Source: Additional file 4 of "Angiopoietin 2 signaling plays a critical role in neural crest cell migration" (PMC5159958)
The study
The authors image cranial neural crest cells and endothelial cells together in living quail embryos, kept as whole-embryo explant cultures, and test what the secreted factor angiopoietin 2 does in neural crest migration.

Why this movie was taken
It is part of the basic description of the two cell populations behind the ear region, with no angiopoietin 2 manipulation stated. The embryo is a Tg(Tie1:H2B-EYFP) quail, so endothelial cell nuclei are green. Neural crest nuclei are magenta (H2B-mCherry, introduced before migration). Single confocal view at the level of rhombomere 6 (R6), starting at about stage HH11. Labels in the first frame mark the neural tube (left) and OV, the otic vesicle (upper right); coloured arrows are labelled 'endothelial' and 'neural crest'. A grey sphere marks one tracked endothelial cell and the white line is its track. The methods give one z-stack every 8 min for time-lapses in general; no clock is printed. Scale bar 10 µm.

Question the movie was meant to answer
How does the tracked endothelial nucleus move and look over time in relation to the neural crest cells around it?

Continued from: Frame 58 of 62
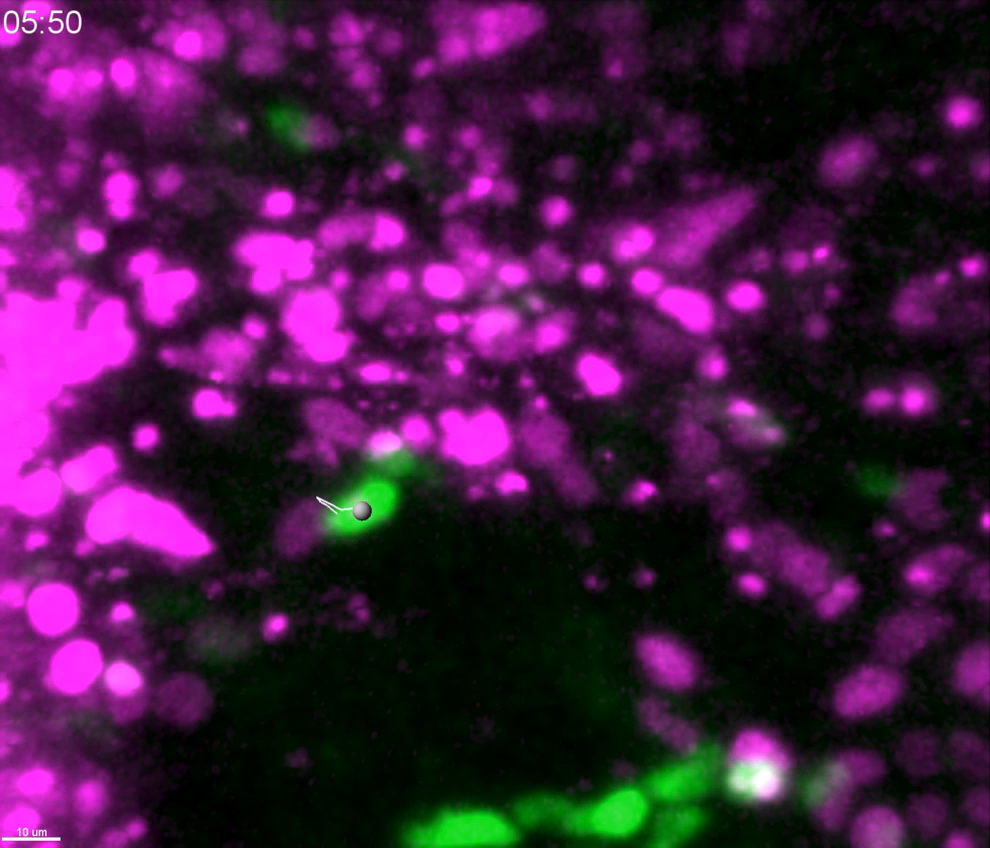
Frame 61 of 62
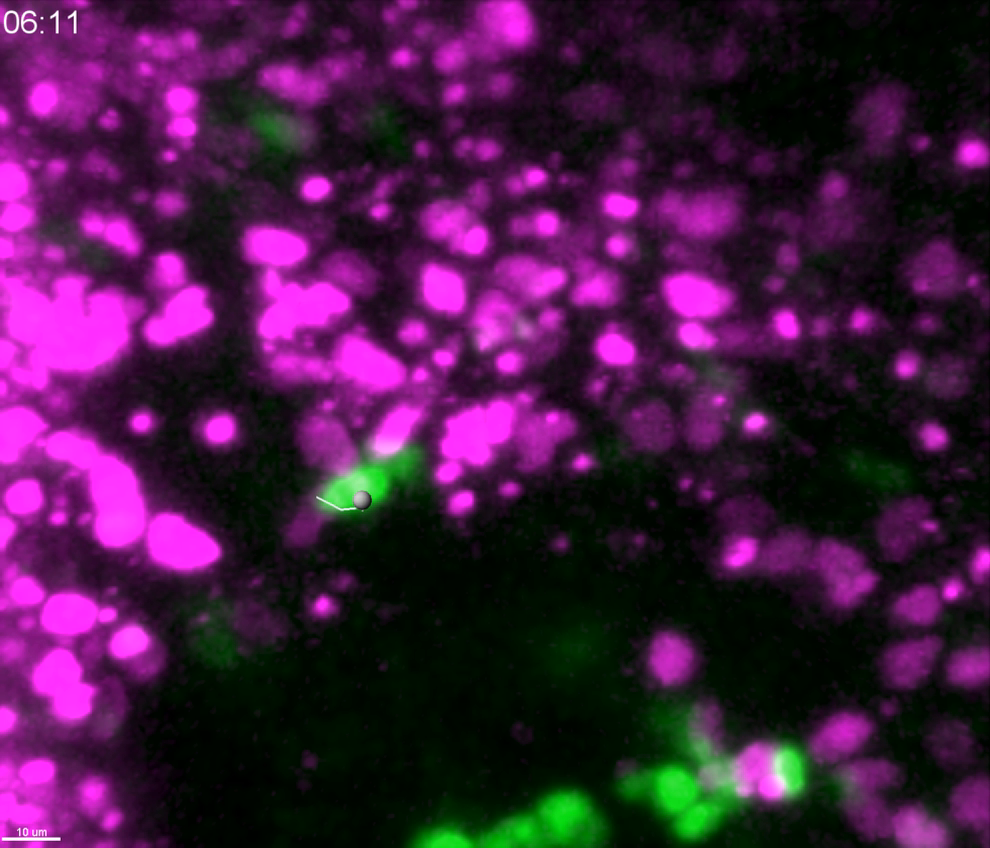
The tracked endothelial cell stays engaged with its neighbour and works its way slightly anteriorly. Its nucleus shifts about 3–4 µm, rounding by 06:04, then stretching obliquely again by 06:11 so that the two H2B-EYFP signals form one band. This fits a flexible, loose adhesion, though the nuclei may overlap in depth. Crest nuclei press in anteriorly and medially. The small crest bodies at its anterior edge give way to one elongated nucleus, so some may have been parts of an intact cell rather than debris.

Crest cells continue arriving: a mass anterior to the pair draws out into a chain, and its leading nucleus separates after advancing roughly 10 µm posterolaterally. Beside the tube, an oval nucleus comes away from a curved crest mass.

In the posterior cord, the bright endothelial nucleus advances about 10 µm laterally and a gap opens behind it, so cells there can move ahead of their neighbours. The leading endothelial nucleus stays overlapped with a crest nucleus until 06:04, more than 20 minutes in all, then shows lateral to it at 06:11. That supports slow passage over or under the crest cell, although a bright crest body still lies against it.

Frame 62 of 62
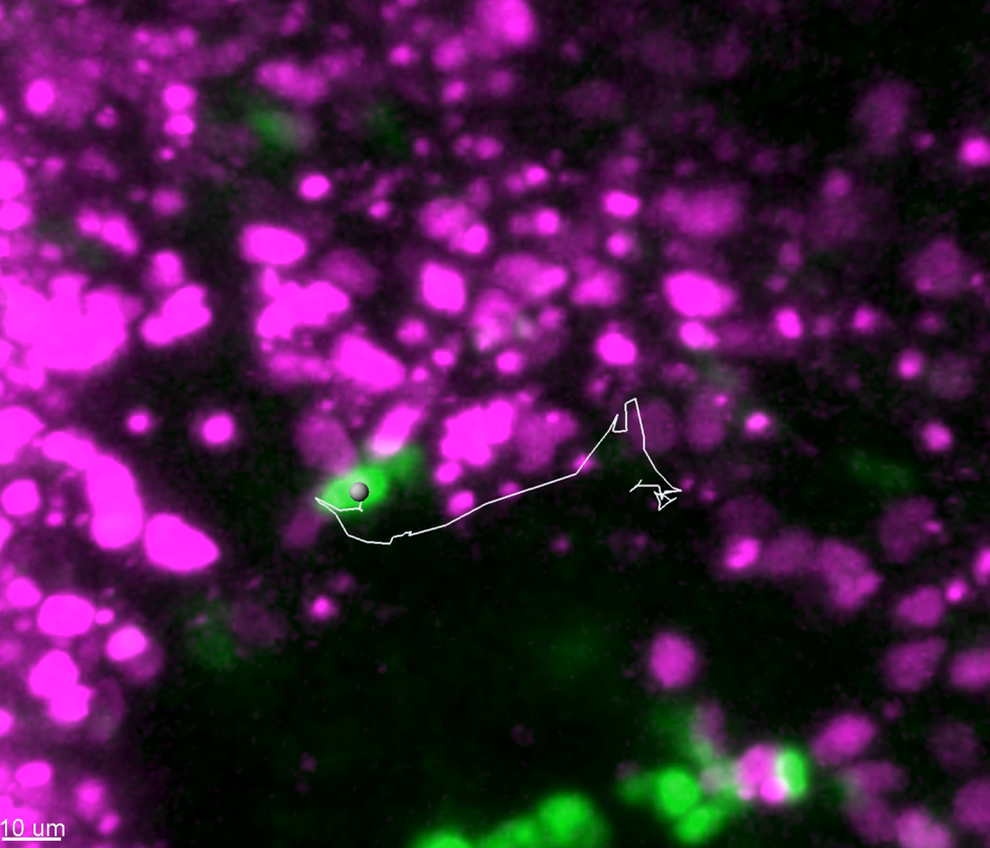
The cells do not visibly change here: endothelial and crest nuclei keep the same shapes and contacts, so this is the 06:11 time point shown again with the whole track, and the small marker shift is not migration.

The full path shows that the tracked endothelial cell migrates in episodes. It first lingers laterally in a tangle of short, reversing steps, then moves anteromedially through the crest debris, pauses, and makes one long, fairly straight run toward the tube, ending in small turns beside its endothelial neighbour. Net displacement is nearly 50 µm medially, averaging roughly 8 µm per hour, yet the dash covered about 20 µm in 14 minutes. This fits an exploring angioblast that becomes briefly polarised, then slows where it meets another endothelial cell, although whether a cue or contact set the direction is unknown. In other quail work, individual endothelial cells likewise switch direction while the population drifts medially (PMC2939056).

No crest cell visibly stops or carries it, and the two populations pass each other in opposite directions, but one track cannot show whether crest cells slow or steer it. The track's last turns are least certain, because the two endothelial nuclei overlapped there.

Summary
Cranial crest cells leave the neural tube at R6 and disperse through mesenchyme shared with Tie1-reporter endothelial cells. Crest signal beyond the tube edge drifts laterally at roughly 10 µm per hour, but individuals pause, reverse and change neighbours. The tracked endothelial cell moves in episodes. It lingers laterally until about 02:06 while nearby crest nuclei apparently fragment, then moves anteromedially through the crest bodies and pauses, its nucleus round by 03:09. From 03:23 it runs posteromedially, covering about 20 µm between 03:37 and 03:51, and draws up beside another endothelial cell by 04:05. From 04:12 to 06:11 the two signals overlap, separate and rejoin; the neighbour's nucleus probably slides round the tracked one from medial to lateral between 04:40 and 05:15. Crest cells pass around both. This is consistent with loose adhesion. Net displacement is nearly 50 µm, mostly medial. Posteriorly, endothelial nuclei gather into a cord-like chain. The changing nuclear shape probably reflects cytoskeletal pulling and confinement, but nuclear labels show neither protrusions nor junctions.

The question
The endothelial cell moves toward the neural tube, against the prevailing crest direction, passing between or over crest cells. Its nucleus shifts little in frames 9–25, advances and narrows by frame 30, rounds in frames 35–36, stretches to nearly 20 µm in frames 39–41, and shortens beside its neighbour in frame 43. It then mostly shuffles and changes shape (frames 45–62), without visible division or fragmentation. Its speed shows no simple relation to how much labelled crest lies within 15–25 µm in this plane: it lingers and dashes in similarly crowded surroundings, and halts beside its neighbour (frames 44–48) where crest covers under a tenth of the nearest 15 µm. Crowding therefore does not explain that stop. The movie answers clearly for the overall path and timing, but only partly for the relation to crest: direct contact, guidance and depth remain unresolved. Track identity is least certain during nuclear overlap, especially frames 47–53. One cell cannot establish a population rule.

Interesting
1. Crest nuclei beside the tracked cell apparently fragment (frames 9–36), and small bright crest bodies grow from a handful to several tens across the view, though brightening signal makes later ones easier to detect. Several such bodies travel with dim, intact crest nuclei for 20–40 minutes (for example frames 33–37, 34–40 and 44–50), so crest cells may be clearing debris from their neighbours. Fairly sure of fragments and pairing, unsure of cause and of uptake. Caspase-3 or TUNEL staining, compared with unimaged and unlabelled embryos, would test death; membrane and lysosome labels would test uptake by crest or endothelial cells.

2. Tissue between the tracked pair and the posterior cord loses its crest: labelled nuclei cover about 13–20% of it in the first hour and about 2–4% by frames 54–61, while crest-stream cover anteriorly rises several-fold. Crest may be sorting into a stream with a sharp posterior edge, with the endothelial cell running along it. Another HH12 embryo of this study also shows a compact R6 stream with sparse crest behind it, and avian hindbrain crest streams are separated by crest-free zones (PMC2405773). The depletion is clear in this view, but the cause is moderately certain at best, as focus or drift could contribute. Full z-stacks, crest density maps and stains for repulsive cues would test it.

3. The endothelial run ends where its neighbour, which had moved toward it, is met (frames 41–45). Mutual attraction or adhesion could seed a vessel; low to moderate confidence from one encounter. Membrane reporters, VE-cadherin staining, ablation of the neighbour and many tracked encounters would separate this from chance.

